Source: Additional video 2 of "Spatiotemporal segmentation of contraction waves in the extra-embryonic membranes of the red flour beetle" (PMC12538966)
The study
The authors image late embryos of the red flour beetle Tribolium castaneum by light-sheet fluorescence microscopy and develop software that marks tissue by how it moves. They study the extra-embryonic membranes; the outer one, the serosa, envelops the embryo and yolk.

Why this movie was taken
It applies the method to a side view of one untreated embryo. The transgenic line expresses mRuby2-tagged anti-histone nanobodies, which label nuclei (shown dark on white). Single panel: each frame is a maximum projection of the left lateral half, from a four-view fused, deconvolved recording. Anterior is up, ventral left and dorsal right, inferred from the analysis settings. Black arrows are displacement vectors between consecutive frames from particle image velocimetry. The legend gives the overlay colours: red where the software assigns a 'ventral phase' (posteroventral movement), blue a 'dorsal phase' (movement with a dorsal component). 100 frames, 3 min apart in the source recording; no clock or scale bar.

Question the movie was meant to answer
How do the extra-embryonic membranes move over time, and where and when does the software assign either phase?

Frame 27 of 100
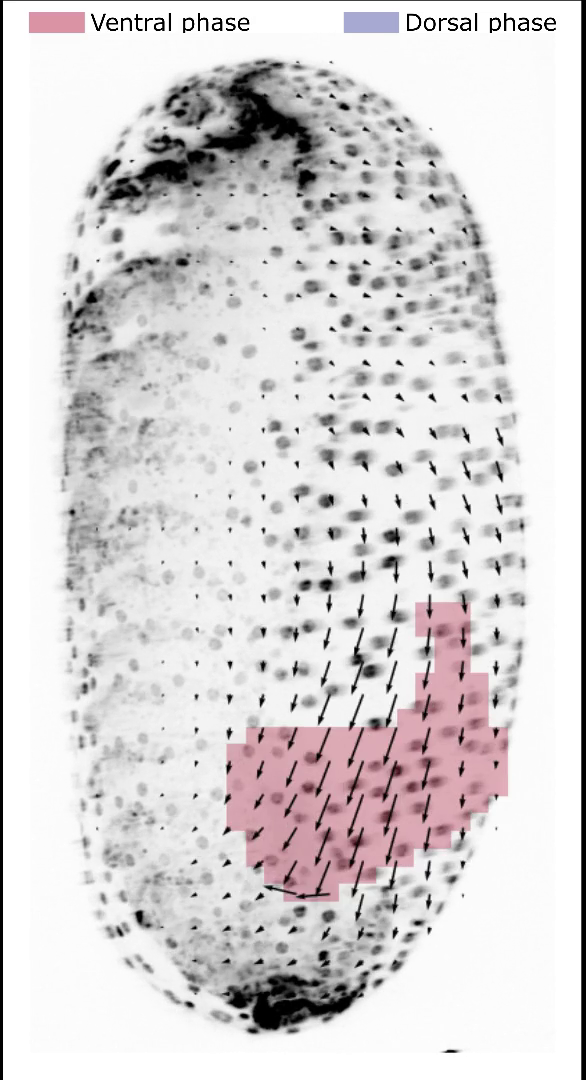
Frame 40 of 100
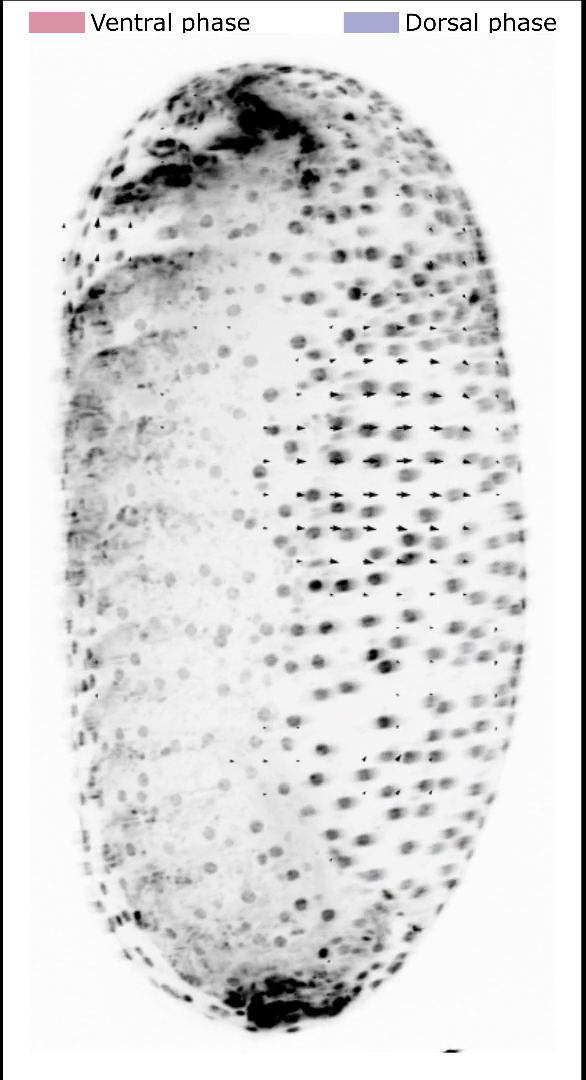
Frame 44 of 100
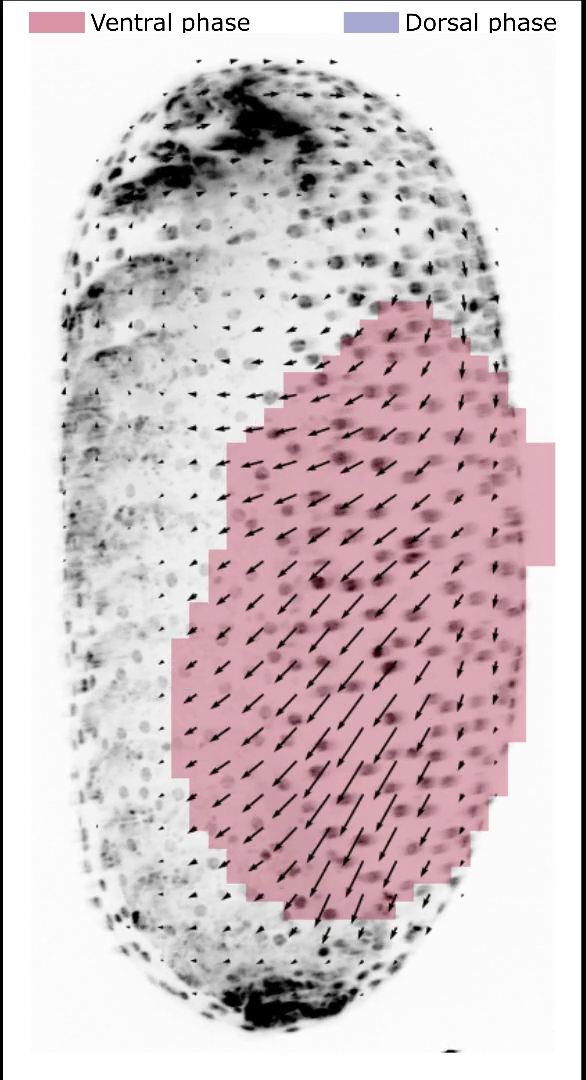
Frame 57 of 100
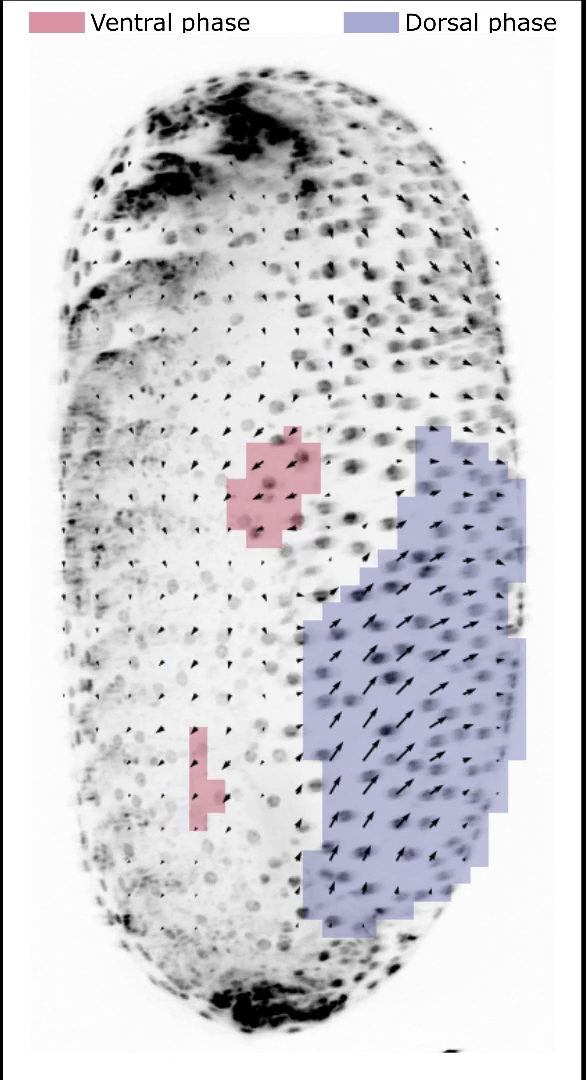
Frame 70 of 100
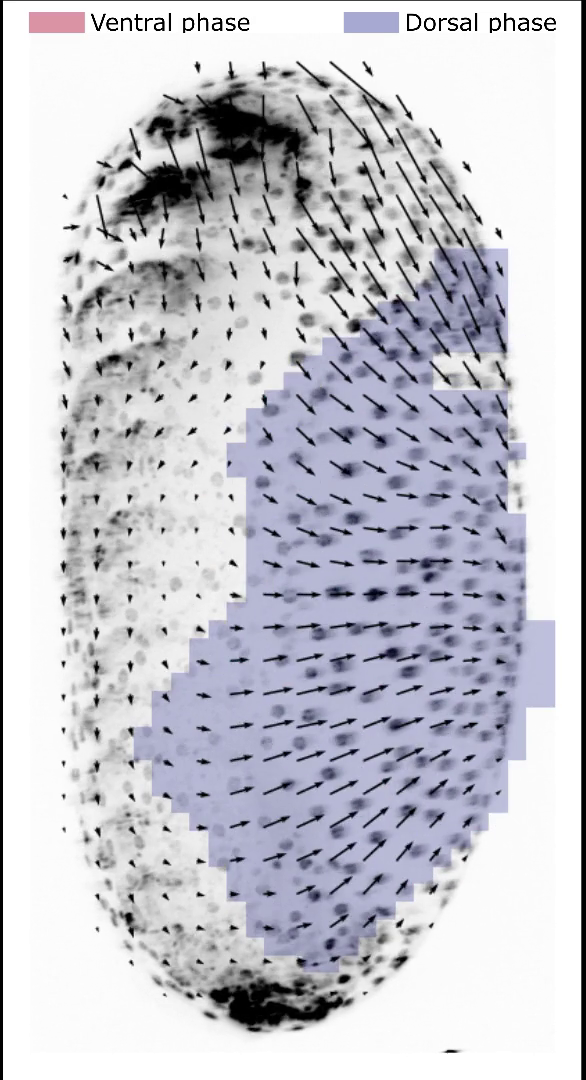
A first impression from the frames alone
Serosal pulses quicken and strengthen, and opening coincides with a sixth posteroventral step. Nuclear steps fall near 78, 129, 162, 195 and 222 min. A further posteroventral step of the sheet comes near 243 min, in the same interval in which the anteroventral contour breaks up. Intervals therefore run about 51, 33, 33, 27 and 21 min. Step sizes rise from about 4-7 to about 15 µm by the fourth pulse, although the marked area does not grow steadily. The membranes may thus open at a particular phase of an accelerating mechanical cycle, by fatigue or by crossing a tension threshold, and not at an unrelated moment. The coincidence and the trend are seen; the causal link is inferred, in one embryo.

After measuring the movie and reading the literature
Beetle egg membranes open as a pulse arrives
In one beetle embryo the surrounding membranes shift in repeated pulses and open 3 to 6 minutes after a sixth pulse has begun; published plots of eight other embryos hint at similar timing in six, but whether the pulse causes the opening is untested.

What is untested comes first: nothing here shows that a pulse causes the membranes to open. That needs pulses blocked or shifted, faster imaging, and rupture scored blind to pulse phase in many embryos.

Late in beetle development the serosa and amnion tear under the head and withdraw over the back. Before that the sheet shifts in pulses: a quick posteroventral step, then a slower return. The first reader proposed that pulses quicken and strengthen, and that opening falls on a sixth.

In this one embryo the timing holds. Tracking the arrow-free recording gave steps near 80, 131, 161, 196, 224 and 245 min. Intervals shorten overall, though not at every step. Strengthening is partial: left posterior displacement plateaus near 10 µm after the first pulse, right-side steps hardly grow, and dorsal steps do.

The sixth pulse could have been recoil, because a torn sheet also slides backwards. Yet movement begins at 240-243 min, the head outline first breaks in the 246-min frame, and the legs stay nearly still until 249 min. The right side leads the left, as before. Its start is therefore a pulse preceding visible opening, while its later part is mixed with retraction. A small hidden tear is not excluded. The authors count it as their wave after rupture.

The other movies show the same embryo. Published plots cover eight more. Six of the eight have a speed rise or ventral phase at opening or up to two frames before; two do not clearly. Direction is plotted for only two of those six; elsewhere the rise may include rupture. In eight of eight embryos tested, opening comes 0.67-0.90 of an interval after the last separate pulse (p about 0.001). Counting two peaks next to rupture as ordinary pulses removes significance (p 0.07-0.12). Peaks were read by eye and the coding was chosen afterwards. DS0002, outside the test, opens at about 1.1-1.2 intervals, just into a new ventral phase.

Fatigue or a growing threshold is weakly supported: intervals shorten first to last in five of eight embryos, not in three, and peak speed rises clearly in only some. In this embryo a larger anterior step one pulse earlier did not open the sheet, which suggests that readiness of the site matters more than pulse size (inference).

My best reading is that a prepared site, such as the amniotic cap, yields late in the cycle or as an ordinary pulse arrives. A shared clock, or chance, remains possible. The paper plots the coincidence without stating it, and I found no other report in a limited search.

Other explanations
1. Common clock: development schedules both, without a trigger. About 0.3. For: rupture begins in a specialised amniotic cap (PMC4786423). Against: does not itself predict late-cycle clustering. Not separable here.
2. Chance. About 0.25. For: the conservative coding is not significant (p 0.07-0.12); DS0004 and DS0008. Against: the 8-embryo cluster under the other coding; DS0002.
3. The sixth step is recoil. About 0.1 for DS0001; open for DS0005-7, where only average speed is plotted. For: retraction also moves the sheet backwards. Against: onset at 240 min with the edge intact and right side leading. A small tear out of view before 246 min is not excluded.
4. Fatigue or growing pulses crossing a threshold. About 0.1. For: last interval is 0.80 or less of the first in 5 of 8 embryos (DS0001, 4, 6, 7, 9), rank trend negative in 6 of 8; peak speed rises in DS0003 and DS0004. Against: last interval is not shorter in 3 of 8 (DS0003, 5, 8), none shortens at every step, and peak speed falls or is not rising before rupture in DS0005, 6 and 8.
5. Tracking or drift artefact. Under 0.03. For: small leg-control shifts at 198 and 207 min. Against: control about 1.1 µm or less at 240-249 min, and opposite left and right dx signs in pulses.

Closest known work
Nearest opened: PMC12538966 (source), same waves and embryos, data plotted; it calls the frequency roughly constant. Left as new: only the explicit statement and first rough test that rupture sits late in, or at the next, wave cycle.
PMC4786423 (opened by passages): rupture begins in an anterior-ventral amniotic cap, serosa drives contraction; no pre-rupture pulses in the passages read.
PMC3828757 (opened by passages): rhythmic posterior-to-anterior pulses in early dorsal closure, after rupture; different stage and direction.
PMC11925399 (not opened, abstract): in regenerating Hydra, contractions focus strain and tissue repeatedly stretches and ruptures; similar kind, other system.
PMC4656187 (not opened, abstract): Drosophila amnioserosa myosin pulses of 1.5-6 min; no rupture in the abstract.

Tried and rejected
Steady acceleration as a general rule: 5 of 8 embryos shorten first to last, 3 of 8 do not, 0 of 8 at every step. Steady strengthening: fails on the right side and on summed left displacement, and in DS0005, 6 and 8; holds for dorsal posterior in DS0001 and for DS0003 and DS0004. Pure recoil: rejected for DS0001 only. Overlay area as strength: not used, since thresholds on direction and speed set it. Phase clustering under the conservative coding: not significant. Not run: blinded peak picking, DS0002 in the test, pulse-blocking, faster imaging. Literature search limited to 7 queries of open papers.

